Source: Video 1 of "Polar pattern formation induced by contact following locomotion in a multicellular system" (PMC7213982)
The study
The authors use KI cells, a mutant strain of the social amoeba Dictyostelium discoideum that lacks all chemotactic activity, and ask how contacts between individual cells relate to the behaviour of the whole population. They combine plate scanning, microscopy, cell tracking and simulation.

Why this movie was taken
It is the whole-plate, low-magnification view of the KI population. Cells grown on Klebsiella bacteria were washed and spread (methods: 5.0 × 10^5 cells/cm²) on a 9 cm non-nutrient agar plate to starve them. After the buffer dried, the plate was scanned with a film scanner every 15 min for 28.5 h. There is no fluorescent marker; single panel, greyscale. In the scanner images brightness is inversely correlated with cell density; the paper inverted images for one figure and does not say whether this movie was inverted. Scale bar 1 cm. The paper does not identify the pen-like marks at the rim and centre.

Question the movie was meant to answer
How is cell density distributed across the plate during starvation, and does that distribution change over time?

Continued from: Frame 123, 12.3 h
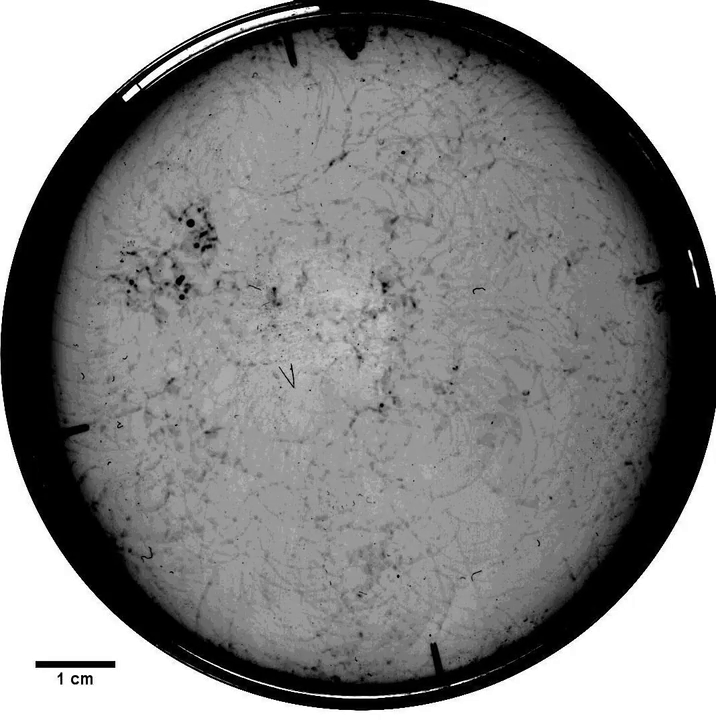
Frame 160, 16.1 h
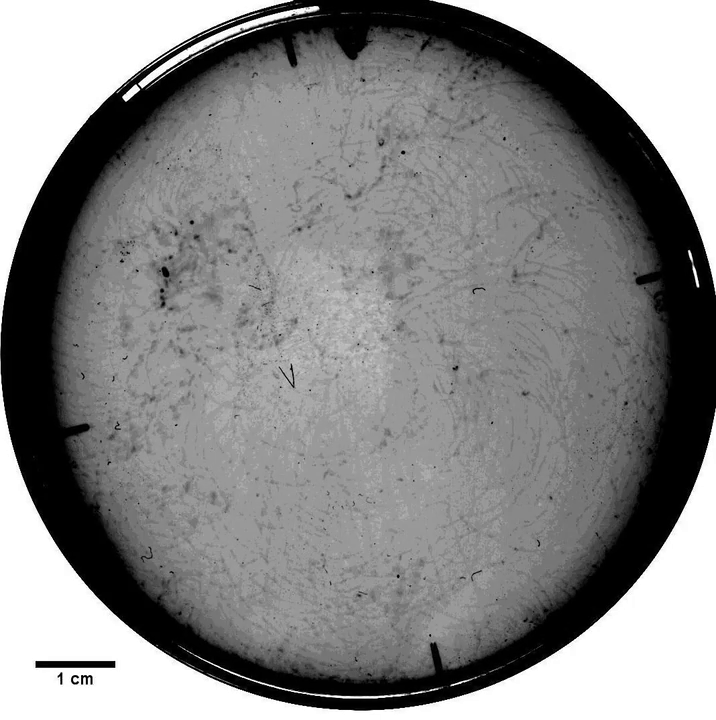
The amoebae are shifting from compact knots to travelling sheets and arcs. On the densest flank, one cluster loosens into a diffuse patch whose curved edge advances steadily toward the centre, by roughly 6 mm. That is about 25 µm/min, the same speed as the thin bands, so its cells probably crawl together in one direction, since random walking would slow with distance and blur the edge.

The round knot that had stayed in place shrinks steadily to a dot. The adjoining cluster does the opposite: several knots merge into one oval mass by 14.9 h, which persists. Interior knots near the centre mostly spread into pale smears. Above the centre, the long inward band thickens into a knotted strand with a hooked end, still advancing.

On the opposite flank, nested arcs become longer and more regularly spaced, curving together over two to three centimetres, and move outward as a set. About 85% of the plate now moves outward. Straight travel at one speed could produce this by itself, because each band ends up moving away from where it began and few enter from the rim; contact following would keep each band aligned.

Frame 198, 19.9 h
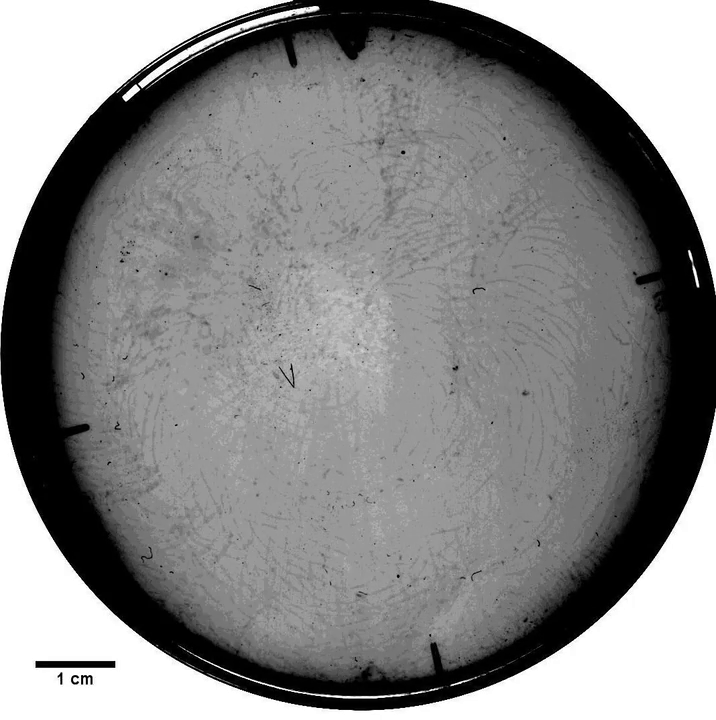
The amoebae are giving up their compact groups and joining a field of travelling arcs. The oval mass on the densest flank rounds by 17.4 h and wastes to a dot by 19.9 h. The knots below it merge, then spread into a strand, briefly gather again around 18.6 h and fade. Cells are probably leaving faster than neighbours supply them, though thinner patches could also reflect cell loss late in starvation.

The diffuse patch's curved edge weakens and breaks into short pieces, but it keeps moving toward the centre by about another 4 mm, at a somewhat slower 17-21 µm/min. Its cells therefore keep their direction even as the group thins.

Meanwhile, arcs often a millimetre or two apart fan across the opposite half, and similar rows appear near the densest flank's rim. Nearly nine tenths of the plate's pattern now travels outward, at about 26 µm/min, with single arcs followed for about a centimetre. Cells probably hold this order by following neighbours. In one zone above the centre, differently oriented sets meet and pass through each other, leaving a ladder-like pattern.

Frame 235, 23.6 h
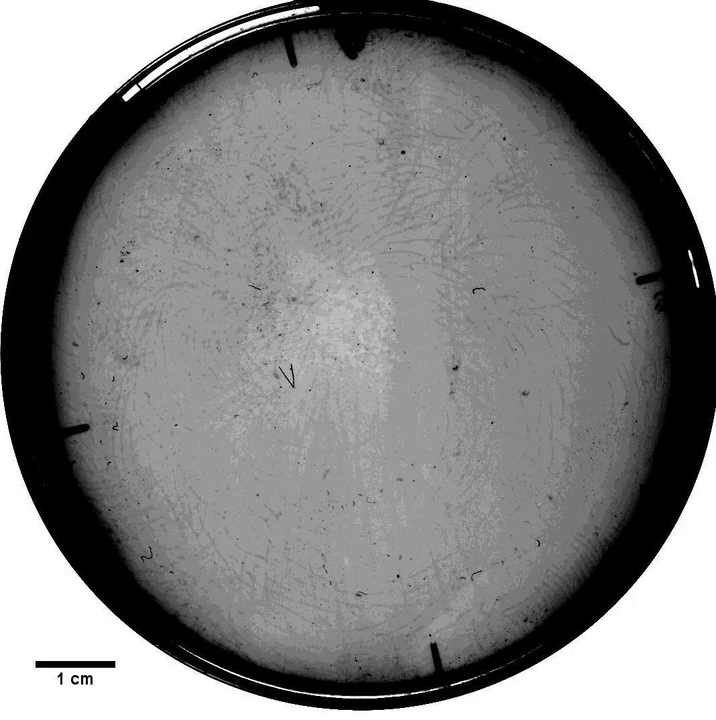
The last disordered groups on the formerly densest flank are being absorbed into the travelling bands. Its diffuse patches and knots, still obvious at 19.9 h, break into fine, roughly parallel streaks by about 21.8 h, and by 23.6 h the same ground carries nested, curved rows, most moving outward. That flank no longer stands out as denser, so cells have probably spread out and aligned rather than simply died, although some late starvation loss could add to the fading.

Over the whole plate more than nine tenths of the pattern now moves outward, at about 24 µm/min. Arcs sweep outward from the upper interior and become cleaner, while the innermost centimetre or so loses its detectable bands. Bands leaving the middle are probably no longer being replaced. Close to the rim, many bands instead run along the edge.

One loose tangle above the centre forms about where the inward-moving edge from the old dense flank reaches outward bands. It stays in place while bands cross it, so collisions there may be holding cells.

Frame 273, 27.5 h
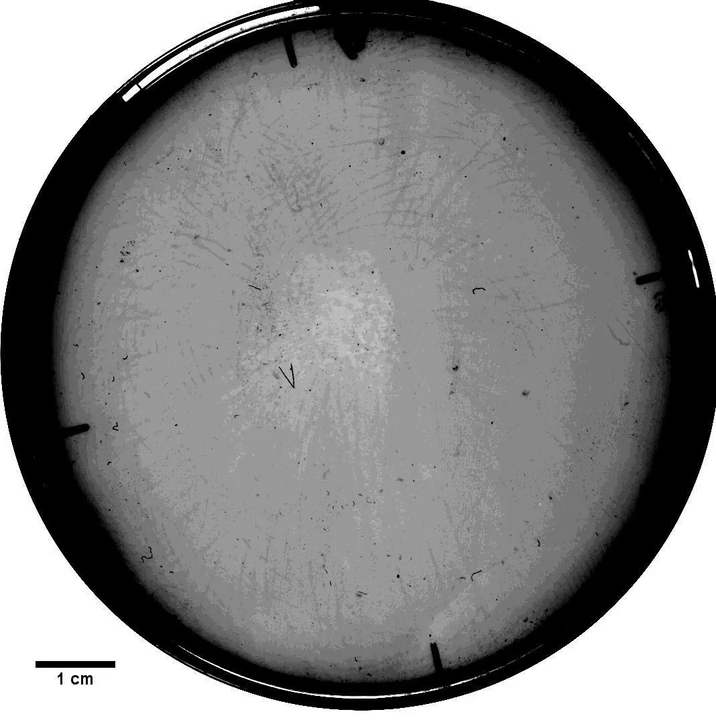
The ordered field is thinning from the middle outward: the amoebae keep travelling bands in the upper interior but lose visible ones over much of the plate. The band-free zone around the centre widens to more than a centimetre in radius, then rows fade on both flanks and near the lower rim. The bands that remain still move mostly outward, slowing only slightly to about 22-23 µm/min. The middle is therefore probably emptying because bands leave and none return, while bands elsewhere also weaken. Small bands losing cells faster than they pick them up, cells spreading too thinly to detect, or death after a day without food would all add to this; density alone cannot separate them.

Above the centre, the remaining lines become fewer, longer and more widely spaced. Some cross in a lattice as differently directed groups pass through each other. The tangle there loosens into short streaks that partly fan together by 27.5 h, so some of its cells are joining the moving field late. Knots beside the centre also weaken. Near the rim, some bands run along the edge.

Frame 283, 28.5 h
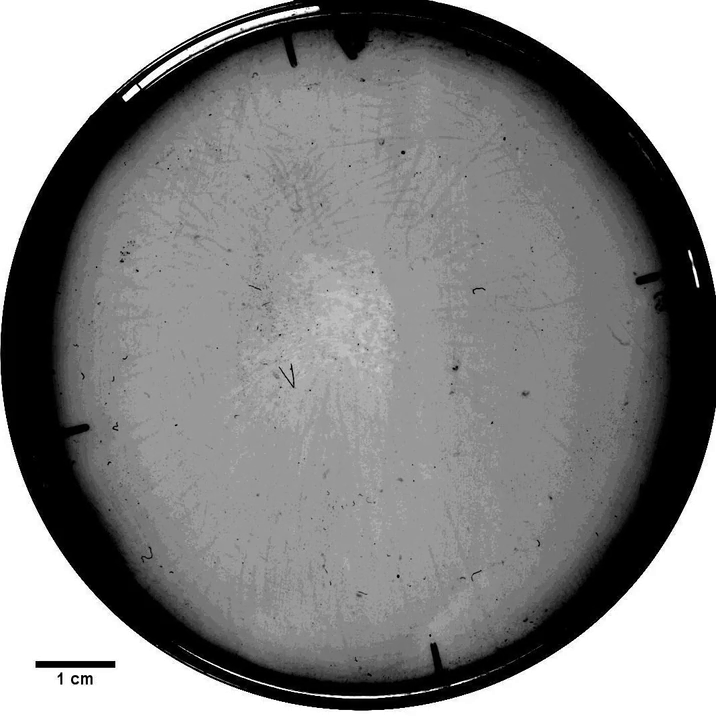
The amoebae end the movie still on the move, with their remaining bands concentrated above the centre. There, the lattice simplifies: many long, shallow arcs break up or fade, while steeper, roughly parallel streaks remain. The surviving bands still advance at about 22 µm/min, mostly toward the rim, so cells are motile and aligned after more than a day of starvation. Where sets cross, one may be outlasting the other by recruiting its cells, though selective cell loss or spreading would look similar. The short rows on the flank opposite the formerly dense one also fade, continuing the thinning that began in the middle.

The tangle fans out short streaks around its edge, but its hooked core keeps its shape and place. The core may be an immobile clump or a surface feature.

Over 28.5 h, these cells moved from clumps through transient knots and crossing bands to a mainly outward-travelling field, without lasting mounds. That fits organisation by contact without chemotaxis, but density alone cannot prove the contact step.

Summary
Starving KI cells, which cannot chemotax, organise into bands that travel across the plate at about 22-29 µm/min. Cells that meet probably align and follow one another, but the scan shows only local density, so these cell-level steps are inferred. Plating clumps mostly dissolved within 0.7 h. By 1.7 h a mesh of strands had formed and was already moving, in mixed directions in the middle and outward near the edge. Until about 12 h, strands crossed while knots condensed, held their place, then rounded, split or wasted away; none became a lasting mound. On the densest flank, the longest-lived knots stood where bands from the rim and the interior converged. The share of the pattern moving outward rose from about two thirds of the outer zone at 1-2 h to over nine tenths of the plate by 21-23 h. One long band ran the other way, inward for about 23 mm from 2.5 to 19.5 h, through many oncoming bands. From about 20 h the middle emptied of visible bands, and by 28.5 h the clearest ones lay above the centre, still moving.

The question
Cell density is uneven throughout, and its pattern changes: compact clumps (0.0 h), a mesh with knots (3.9 h), knots between cell-poor patches (7.3 h), arcs beside one remaining clumped region (16.1 h), then sparse bands on smooth ground (28.5 h). The heaviest groups also change sides: clumps are densest in the middle and toward one flank at 0.0 h, whereas by 7.3 h the largest knots lie on the opposite flank. Density thus separates into dense, moving bands and sparse ground, and local disorder gives way to centimetre-scale order with a mainly outward direction. In the companion plate of cells lacking the contact protein TgrB1, clumps blur in place and the same measurement finds no moving pattern, so contact through TgrB1 is probably needed. The movie does not show how cells interact inside a band. Late fading combines bands leaving the middle with weakening everywhere; spreading and death cannot be separated.

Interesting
1. Bands survive collisions and sort themselves outward (high confidence in the pattern, moderate in the cause). Straight travel at one speed, with few bands entering from the rim, could be enough. In other work KI bands pass through each other while exchanging cells (PMC3725511). Label a few cells to see how long each stays in a band, and compare plate sizes: sorting time should scale with radius.

2. Knots stay put while bands move past, and some last where opposing bands converge. Turnover is clear; the collision explanation is moderate to low in confidence. Calcium-dependent adhesion is an unlikely cause, since KI bands form in EDTA (PMC3725511). Film knots at high magnification for circling cells, and use thickness imaging to separate compaction from loss.

3. Late bands close to the rim run along it, counter-clockwise as displayed in most sectors, though not all (low confidence; the scan may be mirrored). KI cells have a reported clockwise bias that builds spirals (PMC13710842). Repeat with a known viewing side, several plates, and square dishes to separate cell bias from wall guidance.

